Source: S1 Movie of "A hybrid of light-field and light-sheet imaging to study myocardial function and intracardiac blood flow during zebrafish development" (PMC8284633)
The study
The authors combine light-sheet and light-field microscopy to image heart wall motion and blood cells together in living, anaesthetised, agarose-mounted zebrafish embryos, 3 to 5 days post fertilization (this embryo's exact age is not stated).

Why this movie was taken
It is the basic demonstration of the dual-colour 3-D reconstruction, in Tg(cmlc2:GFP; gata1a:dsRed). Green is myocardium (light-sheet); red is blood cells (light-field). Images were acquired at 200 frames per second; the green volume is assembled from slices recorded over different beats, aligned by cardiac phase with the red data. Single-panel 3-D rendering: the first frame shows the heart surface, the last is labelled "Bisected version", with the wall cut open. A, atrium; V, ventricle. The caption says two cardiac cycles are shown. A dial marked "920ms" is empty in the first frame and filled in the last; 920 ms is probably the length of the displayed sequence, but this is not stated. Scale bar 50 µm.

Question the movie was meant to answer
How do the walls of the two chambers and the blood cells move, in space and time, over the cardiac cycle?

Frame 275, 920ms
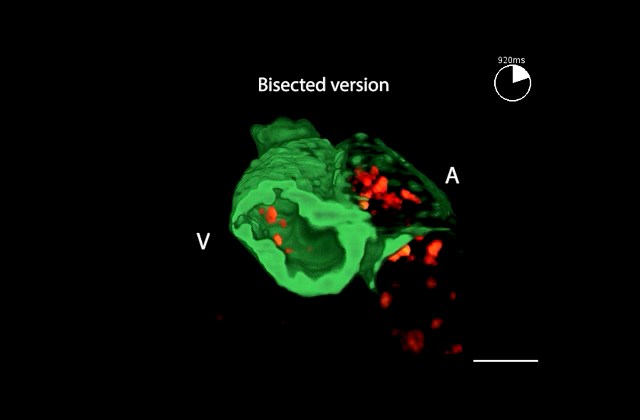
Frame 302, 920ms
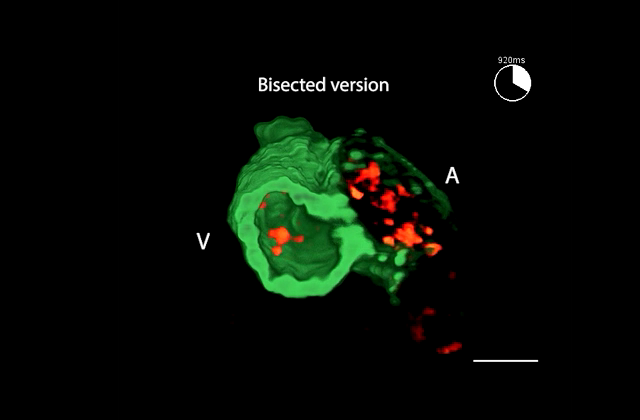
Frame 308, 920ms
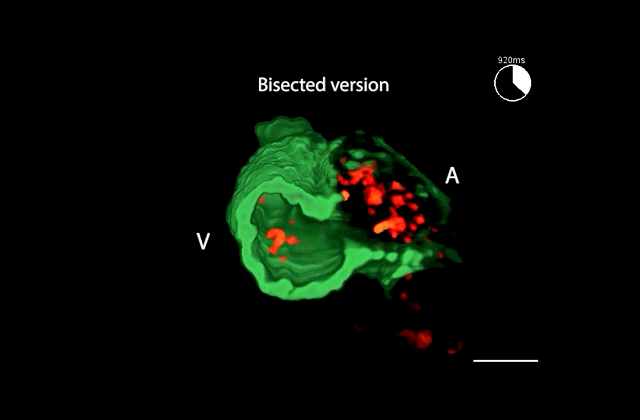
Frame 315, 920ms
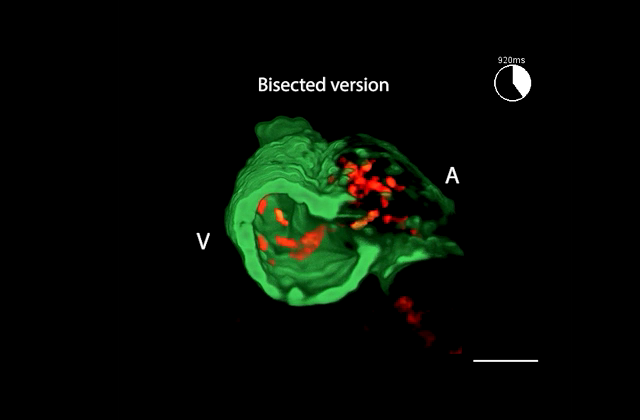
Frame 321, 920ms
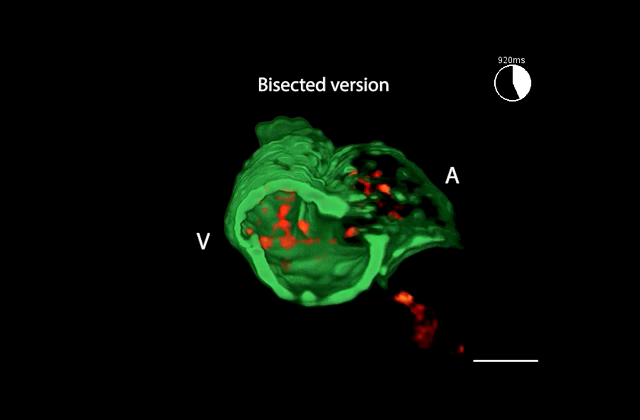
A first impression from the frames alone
Blood re-enters from the outflow side while the ventricle relaxes and the canal muscle is shut. In early relaxation, cells at the outflow recess reverse direction and move inward at about 1 mm/s to join a central cluster. No cell crosses the canal. The event recurs at the same phase of both beats, although the blood data differ between them, and a companion movie (S4) reportedly marks reversal here. Reflux before an immature outlet seals is expected biology. What deserves a second look is how much it adds to early filling, because the lumen cross-section regains about a third of its loss before atrial flow starts. Two alternatives remain: cells may enter the cut volume from depth, or the lumen may change shape without gaining volume.

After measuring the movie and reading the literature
Blood briefly flows backward as the ventricle relaxes
As this young zebrafish ventricle begins to relax, blood cells near its exit reverse and move inward for about 50 ms in both filmed beats; the authors already plot and mark this reversal, and the signal from cells inside the ventricle does not rise while it happens.

What cannot be settled comes first. Saying that blood re-enters and helps fill the ventricle needs cell flux across the outlet and 3-D lumen volume. Neither can be measured in these rendered movies. The nearest substitute came out against it: total labelled-cell signal in the uncut ventricle does not rise during the reversal in either of 2 beats (76 to 66; 87 to 81), although the same measure rises about threefold during atrial filling.

What is seen is a reversal of direction. As the ventricle starts to relax, cells in its outflow half move inward, in 2 of 2 beats of one fish: main frames 293-300 and 390-398. S4 fish 1 appears to be the same recording uncut. Flow there runs outward at roughly 300-550 um/s in mid-systole, then inward for about 50 ms, peaking near 0.9 and 0.7 mm/s. Speeds are uncertain by about a fifth. The lumen cut area has regained about 31% of its loss as the canal opens, measured in one plane of one gated cycle.

Most inward-moving cells were already in the upper ventricle. One blob in beat 1 brightens late near the top edge and moves in from depth; it may have crossed the outlet.

Across six fish, the strong reversal is in one, which appears to be this same animal. Four show a weak inward phase of about 100-135 um/s, and the 5 dpf fish shows essentially none. One fish per later stage cannot establish an age trend, but it agrees with the authors' statement that two fish regurgitate significantly and the others mildly, and with published loss of outflow reversal by 144 hpf (PMC6779468).

The event is in the source paper. The text reports flow reversal across the valves, Fig 3C plots it at the same phase in two beats, Fig 3D labels it, and S4 puts a red arrowhead on it in these frames. Figs 1 and 2 and S3, S4 and S7 Figs show only forward arrows, unsigned speed or summed domains.

The cause, relaxation behind an outlet without a competent valve, is inferred; no valve marker was imaged. What remains new is only the unproven link to early filling, and the evidence leans against a large share.

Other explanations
1) Redistribution inside the ventricle, little or nothing crossing the outlet. For: flat or falling uncut signal in 2 of 2 beats; cells already inside at S4 frame 54. Against: one late-brightening blob at the outflow end; lumen cut area rises with the canal shut. About 40% as the main content. 2) Cells entering the cut volume from depth. Excluded as the source of the motion, since the uncut x-y view shows it; it can explain some sudden appearances in the cut view. 3) Gating or interpolation artefact: red cells differ between beats, so not a copied beat. About 3%. 4) Lumen changes shape without gaining volume: one cut plane cannot exclude it, and the flat cell signal is compatible with it. About 25%. Plasma could enter without labelled cells; not testable here.

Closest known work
PMC8284633 (source; passages and figures opened): the same event, plotted and arrowed. Left over: its relation to lumen area before canal opening, which is unproven here. PMC6779468 (opened, passages): nearest independent paper; zebrafish outflow-tract flow is bidirectional from 56 hpf, with reverse-flow periods shortening until none at 144 hpf; same phenomenon, not related to lumen area in the passages read. PMC11346936 (opened, passages): medaka, bulbus-to-ventricle retrograde flow about 0.3 mm/s at late systole, 13 dpf; other species. PMC2773122 (opened, passages): reversing flow in zebrafish, mostly AV canal. PMC5679653 (opened, passages): 4 dpf flow model assuming a closed outlet during filling.

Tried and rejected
Against the reading: ventricular cell signal flat or falling in 2 of 2 beats; only 1 of 6 fish strong, 1 of 6 without reversal; beat-2 canal gap not empty; scale bars disagree with image match. Failed or discarded: canal-open test by large closing unstable after opening; first scale match ran to the edge of its range, redone; arrow detection by colour confounded, read by eye; first six-fish flow run gave no output, rerun with the S4 fish 1 positive control. Flow boxes were set by eye and differ between fish, so peaks compare only roughly.

